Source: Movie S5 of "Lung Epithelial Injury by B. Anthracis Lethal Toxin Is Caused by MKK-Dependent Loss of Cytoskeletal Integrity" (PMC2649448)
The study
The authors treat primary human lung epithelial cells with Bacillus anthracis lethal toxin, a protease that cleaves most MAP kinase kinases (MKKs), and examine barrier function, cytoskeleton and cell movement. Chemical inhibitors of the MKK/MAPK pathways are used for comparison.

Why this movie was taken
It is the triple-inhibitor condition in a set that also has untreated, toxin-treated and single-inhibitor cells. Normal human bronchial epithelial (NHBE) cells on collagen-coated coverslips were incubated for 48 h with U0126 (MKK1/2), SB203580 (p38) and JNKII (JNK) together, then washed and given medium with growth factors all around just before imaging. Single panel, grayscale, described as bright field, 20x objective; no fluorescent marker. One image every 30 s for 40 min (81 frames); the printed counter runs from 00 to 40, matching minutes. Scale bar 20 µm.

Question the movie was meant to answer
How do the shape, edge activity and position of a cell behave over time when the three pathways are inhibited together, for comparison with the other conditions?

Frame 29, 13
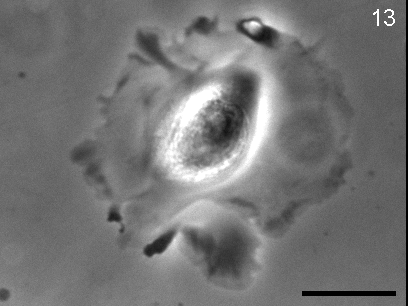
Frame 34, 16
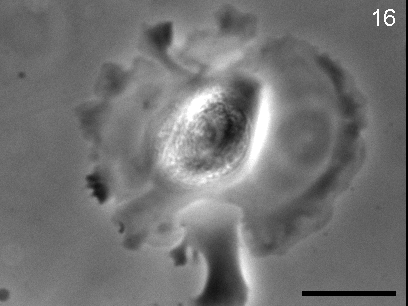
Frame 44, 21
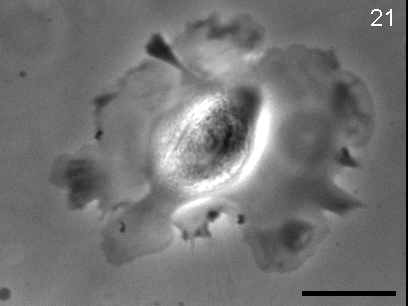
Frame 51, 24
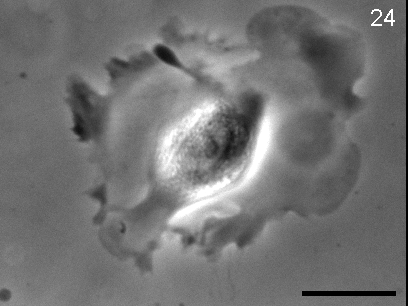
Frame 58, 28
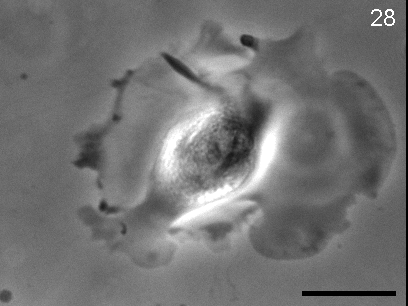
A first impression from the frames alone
The body creeps toward its concave, repeatedly failing margin rather than its largest lamellipodium. The gap between the body and the lower crescent narrows clearly between frames 39 and 81, and the lamella under the body becomes short, while the broad lamella remains on another side. The body therefore moves toward the margin where the stalk recoiled (frame 37) and where a concave edge persists. Pull by a leading lamellipodium does not easily explain this. A contractile arc along the concave edge, or loss of resistance on that side with tension from the rest of the cell, could move the body internally. Smooth concave edges between anchors often carry contractile actin bundles in other cells. The link here is inference from one cell.

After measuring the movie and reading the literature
Cell body shifts toward its indented edge
In one lung cell with three signalling pathways blocked, the cell body slid about 11 micrometres toward an indented edge in 40 minutes, starting about five minutes before that edge's big protrusion snapped back; what pulled or pushed it cannot be told from this movie.

The tests that would show the cause are missing: there is no force map, no actin or myosin label, no cut, and no second cell in this condition. What follows concerns one cell.

The observation holds in that cell. After correcting a small stage drift that runs the other way, the body travels about 11 µm down and 2 µm right in 40 minutes. The lamella below it shortens from 30.6 to 23.5 µm on average, while the eastern one widens from 29.2 to 32.8 µm.

The recoil is not the trigger. The body starts moving at frames 24-26, five to six minutes before the stalk recoils at frame 37, and shows no step then, only a brief modest speed-up. Earlier, smaller failures of the same margin, or the arc that appears at about frames 11-25, remain possible contributors. Kymographs show the arc moving toward the body until about frame 42 and then outward with it. A tight arc that pulls and a thin edge that is pushed would look alike.

The rest of the cell also moves. East and southeast margins expand throughout. The footprint's centre shifts about 5 µm right and 5 µm down. The body begins 2.8 µm north of that centre and lies within 1 µm of it during frames 49-73. Slow translocation with re-centring therefore describes much of the motion without a special role for the arc, and I give it about 50%.

Several measurements go against that reading. The northern margins withdraw only in the last third, too late to start the movement. The footprint centre twice swings upward while the body continues down. The body heads south rather than southeast, and ends about 3 µm past the centre, although those last frames include bad masks and lamella leaving the field. Body speed is not predicted by eastern or southeastern protrusion, and the one nominal correlation, with the north, is one of eight tests. For these reasons arc pulling keeps about 17% and a simple southeast pull about 15%.

None of five other movies clearly repeats the pattern. In untreated S3 the body moves about 10 µm away from a concave edge, but that edge is a retracting rear. S4 and S7 lacked usable drift marks.

The paper shows one still of this cell (Fig 4B) and does not describe the movement. The nearest opened work has actin cables pulling at concave fronts of epithelial colonies; what is left as new is a single-cell description without a mechanism.

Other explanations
1. Contractile arc on the concave edge pulls the body, about 0.17. For: smooth arc between two lobes, first visible about frames 11-25, before or near onset; destination matches; E/W/N sectors do not explain the southward heading. Against: no label; arc moving outward with the body after frame 42 fits pulling and passive pushing equally; 0 of 5 other movies repeat it; in S3 the body leaves its concave edge. 
2. Pull by the expanding E/SE lamella, about 0.15 as sole cause. For: these sectors expand from the second third, when the body is moving. Against: body moves only 2-2.5 µm east; rates do not predict speed (p 0.77 and 0.66). 
3. Loss of resistance when the south stalk failed, about 0.08. Against: body moves 5-6 min before recoil and shows no step at frame 37. For: brief speed-up at frames 38-41; earlier, smaller failures of this margin could still matter. 
4. Rotation or rounding change mistaken for translation, about 0.05. Some rotation is present, but all four windows descend about 50 px. 
5. Other or combined causes, about 0.05. Stage drift is excluded: opposite direction and about one ninth of the size.

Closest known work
Nearest opened: PMC10482382: actin cables at concave fronts contract and pull cells forward, convex fronts crawl; same mechanism as the first reader's, but MDCK colonies and a model. Left as new: only the description that one MAPK-inhibited single cell's body moves toward a concave margin; the mechanism is not shown. PMC5863766 (opened): Dictyostelium migration can begin with rear retraction; here margin withdrawal on the opposite side came late, so the match is weak. Abstract only, not opened: PMC8391736, invaginated actin arcs in single U2OS cells; PMC4079688, nuclear motion uncoupled from the cell centroid in C6 glioma cells, coupled in U87; PMC6635457, ERK-RSK control of myosin phosphatase and edge dynamics.

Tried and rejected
Texture segmentation of the body jumped between halo and ruffles; replaced by window tracking. Dense flow gave the same 53 px but lost seeds; corroboration only. The background control window in a check wandered on featureless ground and under moving edges, so it failed as a control; specks were used. Column-wise bottom-margin detection was noisy. Sector-rate correlations gave no result that survives correction for eight sectors. Footprints in other movies include neighbours or halo and were not relied on except roughly for S8. My first reading, that northern withdrawal drives the movement, was dropped because that withdrawal comes only in the last third.

